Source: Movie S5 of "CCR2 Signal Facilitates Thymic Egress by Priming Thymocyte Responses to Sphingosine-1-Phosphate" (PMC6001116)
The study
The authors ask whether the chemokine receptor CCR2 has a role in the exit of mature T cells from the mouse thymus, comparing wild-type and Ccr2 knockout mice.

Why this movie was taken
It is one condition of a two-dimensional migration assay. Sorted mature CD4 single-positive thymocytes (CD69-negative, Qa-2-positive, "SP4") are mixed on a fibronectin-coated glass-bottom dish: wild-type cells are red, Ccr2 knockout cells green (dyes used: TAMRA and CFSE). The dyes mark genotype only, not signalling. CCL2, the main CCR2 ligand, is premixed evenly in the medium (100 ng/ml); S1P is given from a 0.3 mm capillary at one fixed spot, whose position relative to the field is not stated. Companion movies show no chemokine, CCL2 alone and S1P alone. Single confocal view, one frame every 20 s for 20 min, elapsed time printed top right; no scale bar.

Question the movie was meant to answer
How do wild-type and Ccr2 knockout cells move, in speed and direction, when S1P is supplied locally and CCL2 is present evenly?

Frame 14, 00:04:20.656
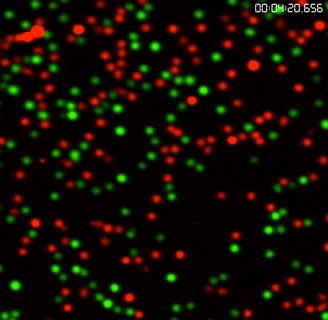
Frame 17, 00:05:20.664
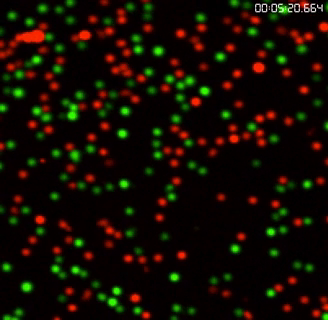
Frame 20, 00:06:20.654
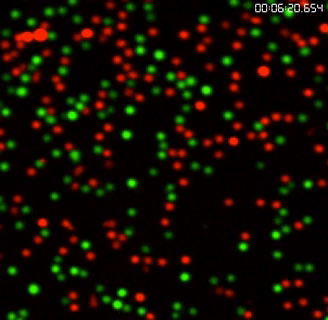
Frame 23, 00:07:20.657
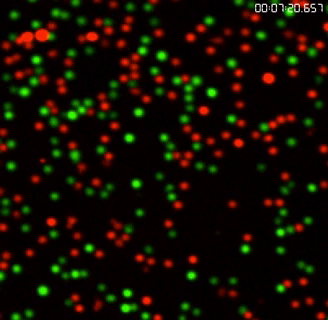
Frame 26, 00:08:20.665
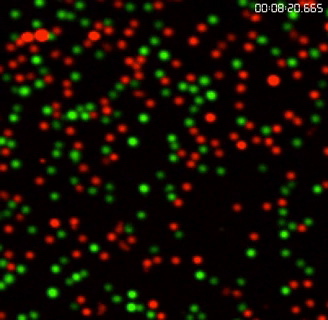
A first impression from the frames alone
Moving knockouts keep going rightward after losing their dye. Seen: about ten knockouts were moving when they dimmed, and all continued rightward, some at much the same pace. Inference: if dimming marks rupture, these cells are dead particles within the population, so part of the apparent S1P-directed migration is passive transport. If only dye was lost, they may still crawl. This could test the assay from within, but it depends on showing that the cells are dead.

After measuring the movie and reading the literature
Cells that lose their dye keep drifting along
In a film of thymus cells said to be moving toward a lure, 17 knockout cells suddenly lost much of their green dye, and 14 of the 15 that were moving kept gliding right at half their earlier pace or more; whether they were dead, and so carried by the fluid, was not tested.

Neither death nor fluid flow was measured in this film, so what follows separates what the dimmed cells did from why.

The dye loss is real. Of 170 knockout tracks, 17 step down, nearly all within one 20 s frame, and do not recover; none of 196 wild-type tracks does. Strips show one round body dimming in place, and simulated drops are found in both colours. The three companion movies lack such a population, so the event rests on one movie, in which genotype cannot be separated from dye.

The continued motion is real on average. Fifteen of the 17 were moving beforehand, and 14 of the 15 then kept at least half their own earlier rightward speed. Their speed relative to moving neighbours was 0.73 before and 0.73 after, with a range of change of plus or minus 0.17. Random wandering did not change in equal windows. But these are laggards: only 6 of 15 ran near neighbour speed afterwards, 4 ran below half of it, one stopped at dimming, and only 2 of the 8 followed longest matched the population. Those two kept pace for about 15 minutes while staying dim and round. Of two stuck cells, one stayed stuck and the other later joined the stream.

The inference that dead bodies travel within the stream is therefore plausible and not shown. Other features lean the same way. Movers of both genotypes go right at nearly one speed while 6-13% stay fixed, which rules out stage drift; steps around the drift carry little memory; four of five large red bodies also drift. Other features do not: in the S1P-only movie free wild-type cells outpace knockouts, wandering here exceeds that without chemokine, and converging tracks, as in Fig. 4D, fit chemotaxis as well as flow. A transwell in the paper shows that these cells can respond to S1P. I put passive transport at about 0.6 for the 15 dimmed movers and 0.5 for most motion of the whole population.

The source paper reports no dye loss and, in the passages read, no drift, bead or dead-cell control. The nearest paper opened, PMC10562802, already warns that residual drift sweeps weakly adhesive lymphocytes, and found no chemotaxis of naive T cells to S1P-rich serum. What is left as new is the before-and-after comparison of dye-losing cells inside the assay. A death dye with beads or fixed cells in the same dish would decide it.

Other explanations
1. Dye lost, cell alive and crawling. For: unchanged mean speed fits equally; no death marker. Against: an abrupt loss of half to two thirds of a protein-coupled dye is hard without rupture; no polarised shape is seen, though cells are only 7 px wide. About 0.2.
2. Population truly chemotactic; dead cells pushed or dragged by neighbours. For: velocities of cells within 12 px correlate (0.28-0.40 over 10 frames); 6 of 8 long-followed dim cells ran slower than the population. Against: two kept full population speed for about 15 min. About 0.15.
3. Optical cause of dimming (focus, bleaching, acidification). Against: green only, asynchronous single-cell steps, neighbours unchanged, no recovery, no broadening. Sudden quenching is not excluded. About 0.1.
4. Tracking swaps. Against: strips of all 17 events. Below 0.03.
5. Stage drift. Excluded: 6-13% of cells stay fixed while others move.

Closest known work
PMC10562802 (opened), nearest: human naive T cells in flow-free microfluidics. Same: states that residual drift washes away weakly adhesive lymphocytes and that unresponsive cells show pure Brownian diffusion; finds no directed displacement toward S1P-rich serum. Differs: human naive CD4 cells, ICAM-1, serum source; in the passages read, no dye-losing cells as tracers. Left as new: cells that lose dye mid-movie, compared before and after within one S1P assay.
PMC3118187 (opened): chemotaxis chamber sealed to prevent flow; adherent cells.
PMC8624610 (opened): CFSE-labelled target killing with death read by 7-AAD; no single-cell step loss in the passages read.
PMC3442097 (not opened): a cytotoxicity assay that reads lost CFSE as killed target cells; supports rupture only by analogy.
PMC8033042 (not opened): human T cells mainly chemokinetic in a CCL19 gradient.
Nine literature searches gave no paper using such internal tracers.

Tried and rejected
An apparent fall in wandering after dimming came from unequal windows and vanished with equal windows and controls. An earlier 'no change' rested on a p value; confidence ranges were added and the claim narrowed. Checks failed on script errors. Stage drift, swaps, duplicate frames and blindness in red were rejected. The uneven flow field (vx 1.8 left, 1.2 right) fits flow and chemotaxis alike. Near memoryless jitter does not by itself prove passivity. All um values are inferred.

